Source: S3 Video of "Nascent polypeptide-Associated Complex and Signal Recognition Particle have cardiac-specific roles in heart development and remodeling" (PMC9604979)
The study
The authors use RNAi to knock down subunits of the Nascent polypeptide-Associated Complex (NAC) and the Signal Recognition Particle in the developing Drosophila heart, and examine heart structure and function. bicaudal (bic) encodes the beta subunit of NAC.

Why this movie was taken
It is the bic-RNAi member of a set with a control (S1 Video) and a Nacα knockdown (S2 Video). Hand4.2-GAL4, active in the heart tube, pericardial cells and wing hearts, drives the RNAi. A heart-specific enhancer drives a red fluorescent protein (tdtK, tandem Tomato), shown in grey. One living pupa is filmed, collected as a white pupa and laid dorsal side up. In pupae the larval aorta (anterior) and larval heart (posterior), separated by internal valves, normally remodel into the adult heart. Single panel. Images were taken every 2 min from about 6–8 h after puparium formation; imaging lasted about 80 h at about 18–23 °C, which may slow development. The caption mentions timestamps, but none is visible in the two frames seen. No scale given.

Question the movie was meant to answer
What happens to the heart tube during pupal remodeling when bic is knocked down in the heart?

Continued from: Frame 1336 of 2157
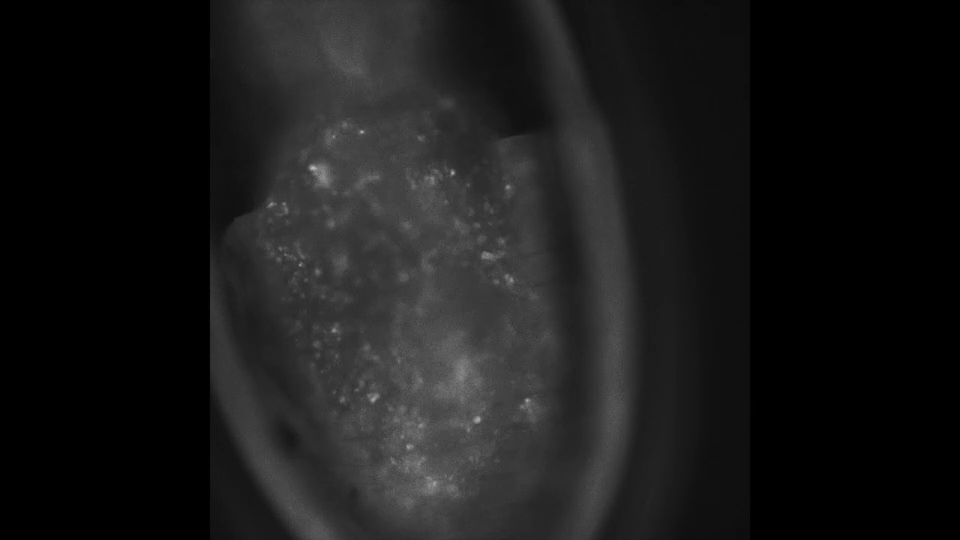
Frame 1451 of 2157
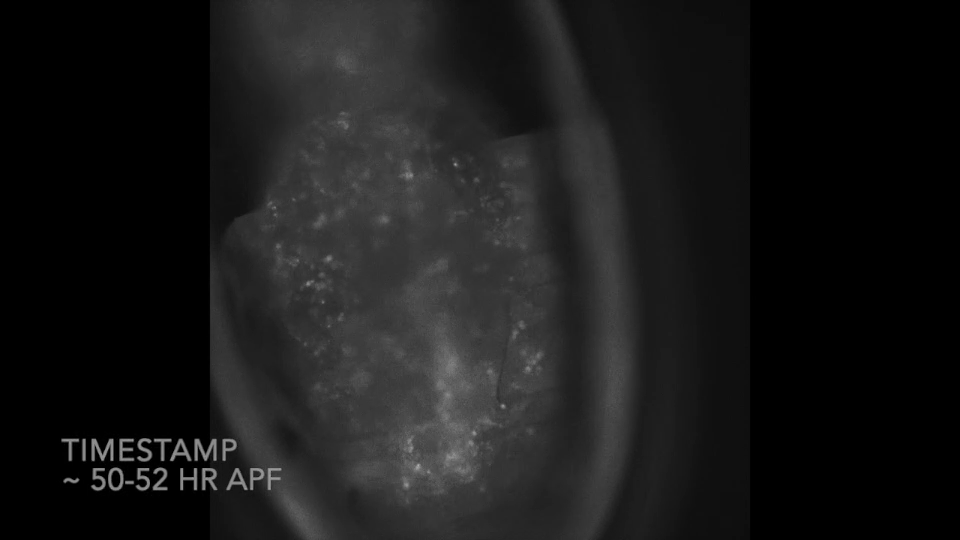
The loose cells are still being redistributed at about 50-52 h by the pupa's clock, and the rear midline material has drawn into a narrower streak without forming a heart tube. Over these nearly 4 hours, the hazy rear patch first broadens and bends at its front, then straightens into a soft strip joined to the grainy cluster behind it. Such bending and reshaping fit gut, or fat gathered along it, better than a tethered heart. Its midline position still allows dim tdtK-labelled tissue, but no paired walls or lumen appear.

The mass near the front shoulder shrinks, stretches thin and is gone by the end, so my reading of it as firmly attached fat was at best temporary. It probably broke up or sank out of focus.

A fine dark line appears lengthwise along one flank and persists, perhaps a trachea or a crease in the pupal cuticle. The control pupa has no walled tube at this age on its clock, so heart loss under bic knockdown is possible but not yet shown.

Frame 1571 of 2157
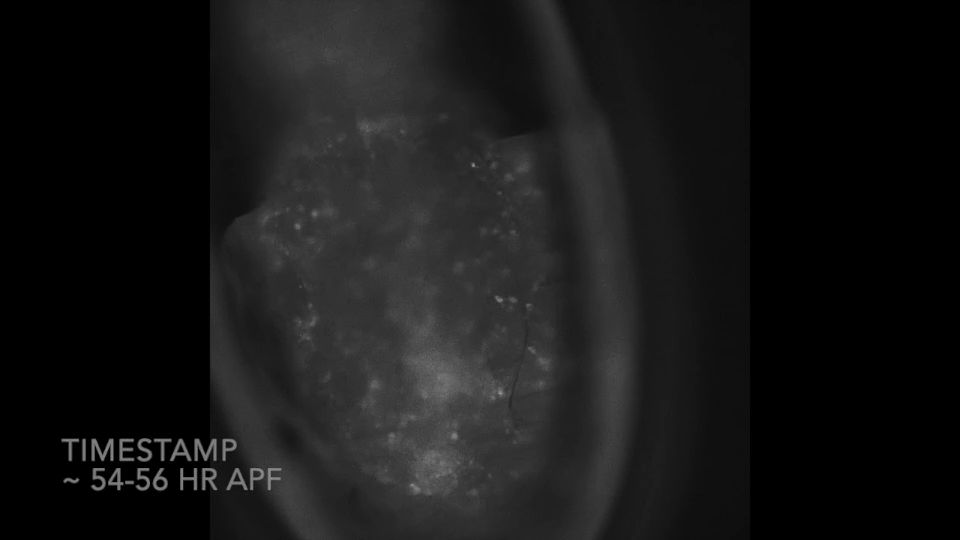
The abdomen's loose cells keep redistributing to about 54-56 h by the pupa's clock, and the midline streak proves as changeable as before, which again argues against a tethered heart tube. Over these 4 hours it broadens, briefly draws out into a slanting strip, then spreads into a hazy patch, while the grainy cluster behind it becomes more compact. Gut shifting beneath gathered fat cells would explain this, though a dim, fixed tube could still lie hidden.

Both flanks lose many of their granules gradually, so cells are probably moving deeper or being cleared. A small patch settles at the front margin near the midline and persists for the last couple of hours. It may be lodged fat; cardiac tissue is possible, but it shows no tube.

The dark line on one flank drifts outward and tilts while the body outline stays still, favouring a trachea or other movable tissue over a fixed cuticle crease. The control pupa only begins to show faint paired signal at the front of the abdomen around this age, so the lack of tdtK-labelled walls here is only now becoming informative about bic knockdown.

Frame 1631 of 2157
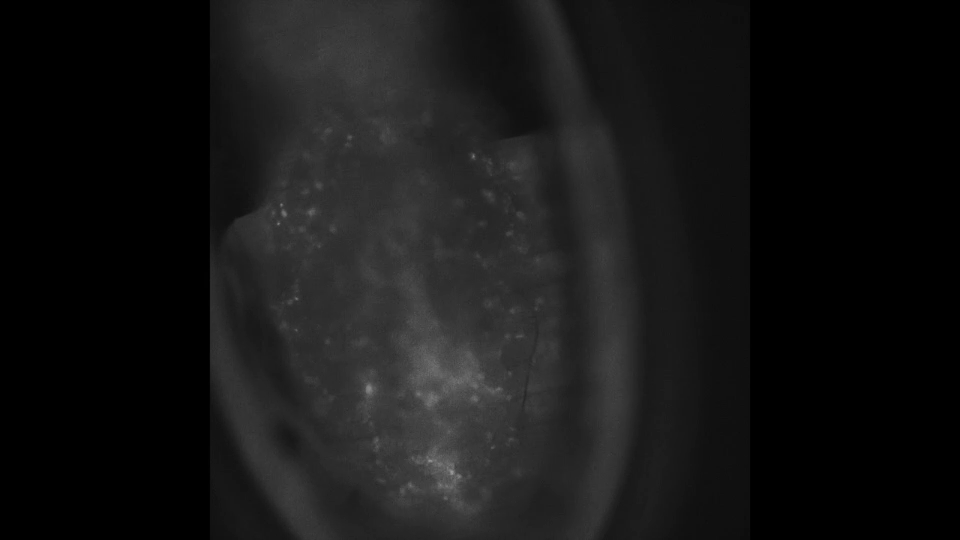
The abdomen's loose cells keep sorting over these 2 hours, gathering along the outer flanks and rear midline while the centre loses much of its soft mottling. One flank's granule cluster thins into a chain and shifts outward, while the dark line on the opposite flank also drifts outward. Opposite movements inside a still case argue against simple sliding or rolling of the body; the abdomen's soft tissue may be spreading sideways, though a small change in depth is possible.

The midline haze draws forward into a tapering streak. Partway through, a row of granules also extends sideways from it, then becomes patchier. A side branch does not fit a simple heart tube, and fat collecting over gut or along a segmental fold is more likely. The streak's midline position still allows dim cardiac tissue, but no paired tdtK-labelled walls or lumen appear.

The front-margin patch dims and loosens, favouring temporarily lodged fat. By about this clock age the control pupa has paired tdtK-labelled patches at the front midline. Their absence here is the first direct sign that the adult heart is failing to form under bic knockdown, unless this pupa is simply developing more slowly.

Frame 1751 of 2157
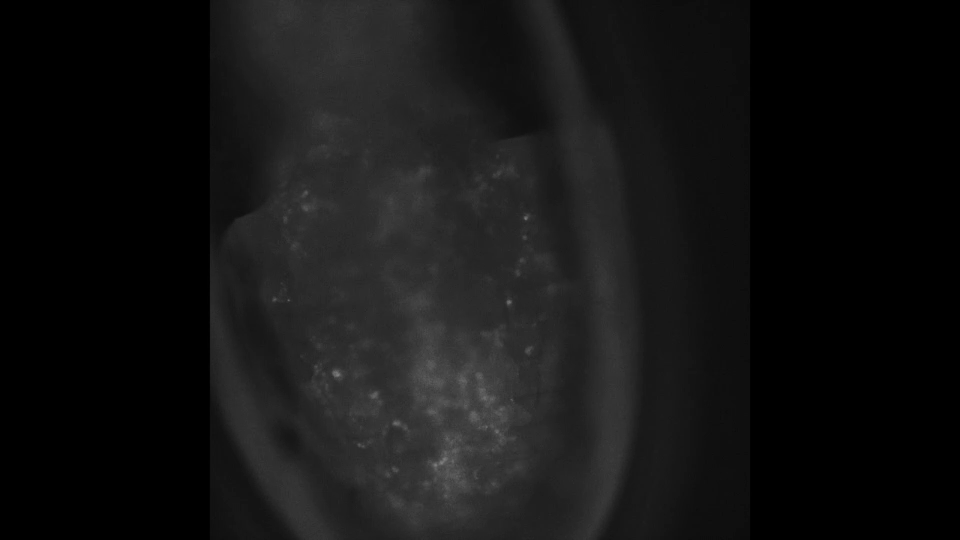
The loose cells of the abdomen are shifting toward the rear over these 4 hours, around and just after 58-60 h by the pupa's clock, and still no adult heart is assembling. The rear midline mass and its side branch sharpen over the first hour or so, then break into granules that spread across much of the rear third, while the front margin and front flanks gradually empty. The branch's break-up supports the earlier reading of gathered cells, probably fat, rather than cardiac tissue.

A soft patch also appears near the front midline, slants into a strip and rounds up again, more like shifting gut or deep fat than a tethered tube. By contrast, a tiny cluster on one flank hardly moves, so a few cells or debris are probably stuck to the body wall.

Over these hours the control pupa's paired signal sharpens into two bright walls in the front of the abdomen. Here nothing comparable forms, so failure to build an adult heart under bic knockdown is now the better reading, though delayed development or a dim tube beneath these cells cannot be excluded.

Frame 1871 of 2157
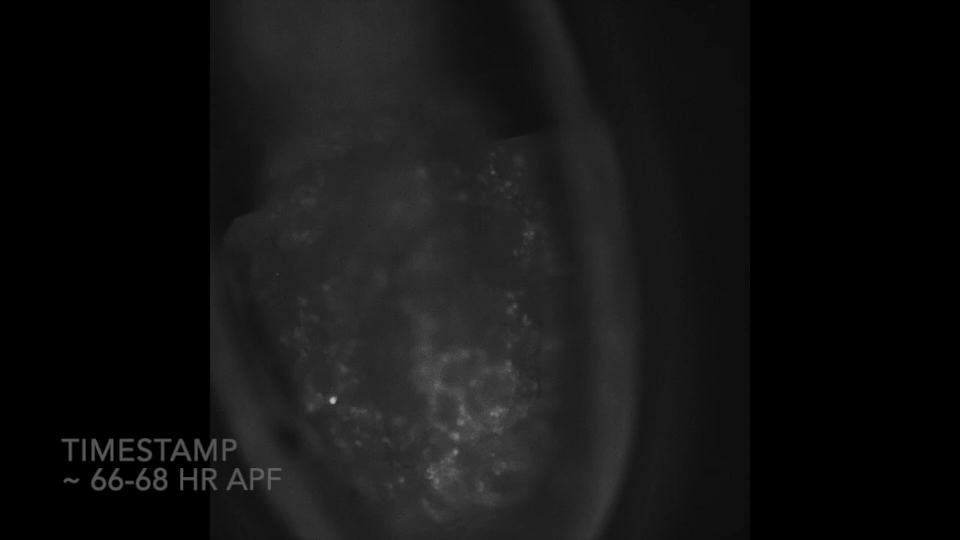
The loose cells at the rear are being reorganised around rounded, darker spaces, still without forming a heart, by about 66-68 h on the pupa's clock. A single dark gap opens in the rear midline cluster partway through this 4-hour interval. By the end, several adjoining rings of granules and haze lie mostly to one side of the midline. Fat cells packed around gut loops or fluid pockets could make this pattern. The rings do have dark centres, but they are not continuous, paired tdtK-labelled walls around a lengthwise lumen, so they do not read as a cardiac tube.

One compact, bright body on a flank holds its place for over an hour, then creeps rearward. It may be a fat cell or a haemocyte loaded with debris; whether it contains tdtK from dead cardiomyocytes is unknown. The tiny cluster I thought was stuck to the body wall fades, so any attachment was temporary.

The front midline patch broadens and dims, again unlike a fixed tube. In the control at this clock age, bright walls run back from the front of the abdomen and tdtK also marks the rear midline. The contrast strengthens the case for heart loss under bic knockdown.

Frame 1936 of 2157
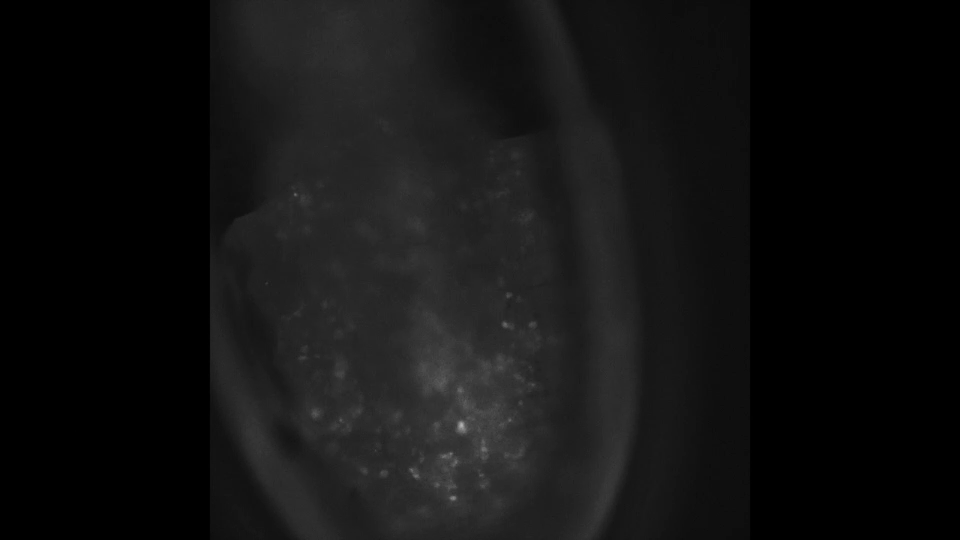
The ring-like clusters at the rear come apart over these 2 hours, so they were probably temporary packing of loose cells around fluid spaces rather than the wall of an organ. The dark centres shrink and fill gradually; by the end, a soft patch near the midline grades into scattered granules behind and to one side. This makes fixed gut loops a less likely cause than I suggested, although gut could have shifted or sunk beneath the cells.

The compact body on one flank creeps slightly rearward and outward, then dims and blurs. It is probably sinking out of focus, though loss of its contents is possible. Meanwhile, a cell or clump in the rear cluster brightens and largely holds its place, perhaps lodged there. Whether either contains tdtK from dead cardiomyocytes cannot be told.

The midline haze still has no paired tdtK-labelled walls or lumen at about 66–68 h or slightly later, so heart loss under bic knockdown remains likely but unproven.

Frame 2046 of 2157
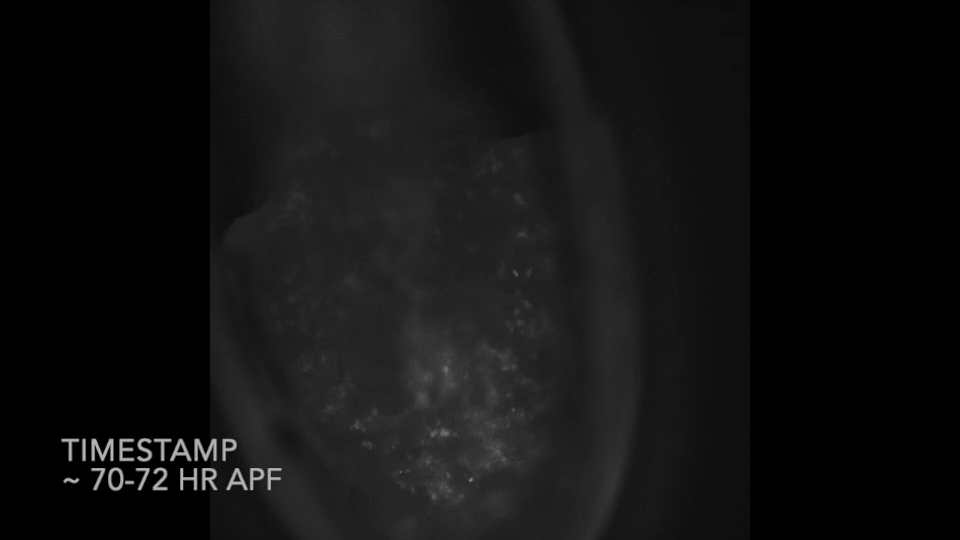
The loose cells are still being reshuffled at about 70-72 h by the pupa's clock, and no adult heart tube has emerged. Over nearly 4 hours, granules on one flank thin out and those at the rear regroup, some ending up along the rear edge of the dark central region, while the body outline stays still. The opposite flank keeps a chain of granules whose members keep changing, as expected of cells moving through haemolymph rather than growing tissue.

The bright rear clump shifts slightly across the midline region but persists, changing between a single spot and a close pair and looking smaller at the end. It is probably a lodged aggregate of two or more cells, perhaps haemocytes holding debris, rather than part of a growing tube.

The rear midline haze weakens, then recovers as a soft strip and ends overlaid with granules. Its return allows gut, deep fat or dim cardiac tissue beneath moving cells, but it has no paired tdtK-labelled walls or lumen. By this clock age the control pupa has a continuous labelled tube from the front of the abdomen to its tip. Its absence here strongly favours heart loss under bic knockdown, although slower development in this animal could still contribute.

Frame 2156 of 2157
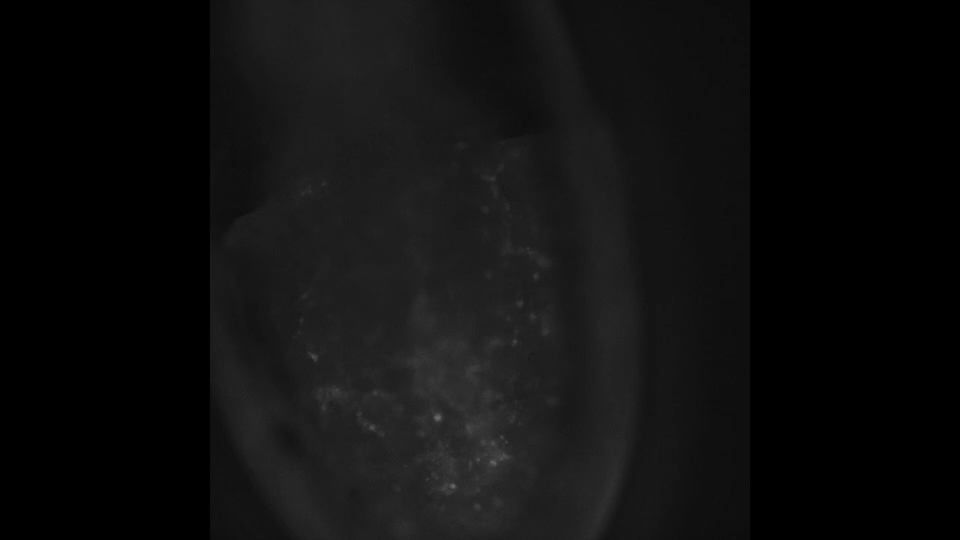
The pupa reaches the end of filming, just past about 74-76 h on its clock, with loose cells still moving but no adult heart tube. Over these nearly 4 hours, the rear midline glow briefly gathers into a rounded patch, then spreads and dims without paired tdtK-labelled walls or a lumen. The rear clump, which has now lasted over 8 hours, creeps slightly forward and then stays put, so it is probably lodged, perhaps a debris-filled haemocyte. Flank granules draw into thin, linked lines, possibly cells settling along folds, muscles or tracheae.

The larval chamber was present at first and never returned as a recognisable tube. In the control, tdtK signal also fades around pupation but returns as a complete adult tube, so the abnormality here is failure to return, and heart loss during remodeling is the best reading. One guess is that lowered NAC β leaves remodeling cardiomyocytes unable to handle new proteins, causing stress and death. Death itself was never seen. The rows of adult bristles that the control shows from about 66–68 h are also not visible here, so delayed or arrested development, or focus below the cuticle, may contribute. Dissected hearts would settle it.

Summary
The fly heart is a dorsal tube of cardiomyocytes that normally survives metamorphosis by remodeling into the adult heart, which demands heavy protein synthesis. Here, bic-RNAi lowers NAC β, a factor that helps handle new proteins, in heart cells. At the start, two tdtK-labelled walls around a lumen show that a larval chamber had formed, and a short streak ahead of it is probably aorta. For about two hours the walls changed spacing from view to view. Both structures faded at about 6–8 h after puparium formation; a blurred trace came and went until about 11–13 h. The body then surged forward and back, as expected of pupation. By about 18–20 h the fat body was becoming granular, and loose cells, probably fat cells with some haemocytes or debris, later filled the abdomen. They kept regrouping without steady flow. A midline haze formed, bent and broke up repeatedly, unlike a tethered heart. Filming ended just past 74–76 h with no recognisable adult tube.

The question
With bic knocked down, the larval heart tube is present at first, disappears from view and is not replaced by a visible adult heart. Frame 1 shows the paired walls; frames 251 and 441 lack them; frames 1631, 1871 and 2156 show loose cells and changing haze instead. The control movie shows which absence matters. Its tube also goes out of view around pupation and stays hidden until about 54–58 h, so lack of a tube before then is normal. Paired walls then appear in the control, and a continuous adult tube is present by 70–72 h. Its front-midline signal rises from about 0.9 to 1.4 times that of the flank, while here the ratio stays near 0.8–1.0. The Nacα knockdown movie also ends without an adult tube. Heart loss or failed remodeling is therefore the best reading. No frame shows cardiomyocytes dying, each genotype is one animal, and a dim or deep tube or delayed development is possible, since the control's late adult bristles are not visible here. Dissected hearts are needed.

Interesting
1. The tube dims at about 6–8 h, while the control's stays bright until pupation. Cardiomyocytes may already be failing, or lowering tdtK, as the larval stage ends; haze from loosening fat may add to it. Confidence is low to moderate. Imaging in depth with a cell-death reporter, and switching on RNAi at different ages, would test this.

2. Pupation and apparent fat-body dispersal proceed without a visible heart, and loose cells keep regrouping in the control too. Pupal fat cells swim by their own actomyosin waves (PMC12148041, PMC6113741), and normal hearts stop beating for most of the second pupal day (PMC4565115), so cell movement is a poor readout of the heart. I am fairly sure of the movement, less sure of cell identity. Labelling fat cells, and injecting beads to report haemolymph flow, would test it.

3. A few compact bodies last for hours, one near the rear midline for over 8 h, and late flank granules draw into thin, linked lines. These may be haemocytes carrying cardiomyocyte debris and cells settling along muscles or tracheae. Confidence is low. Separately labelled haemocytes and fat cells, plus pupae without tdtK to reveal autofluorescence, would test this.

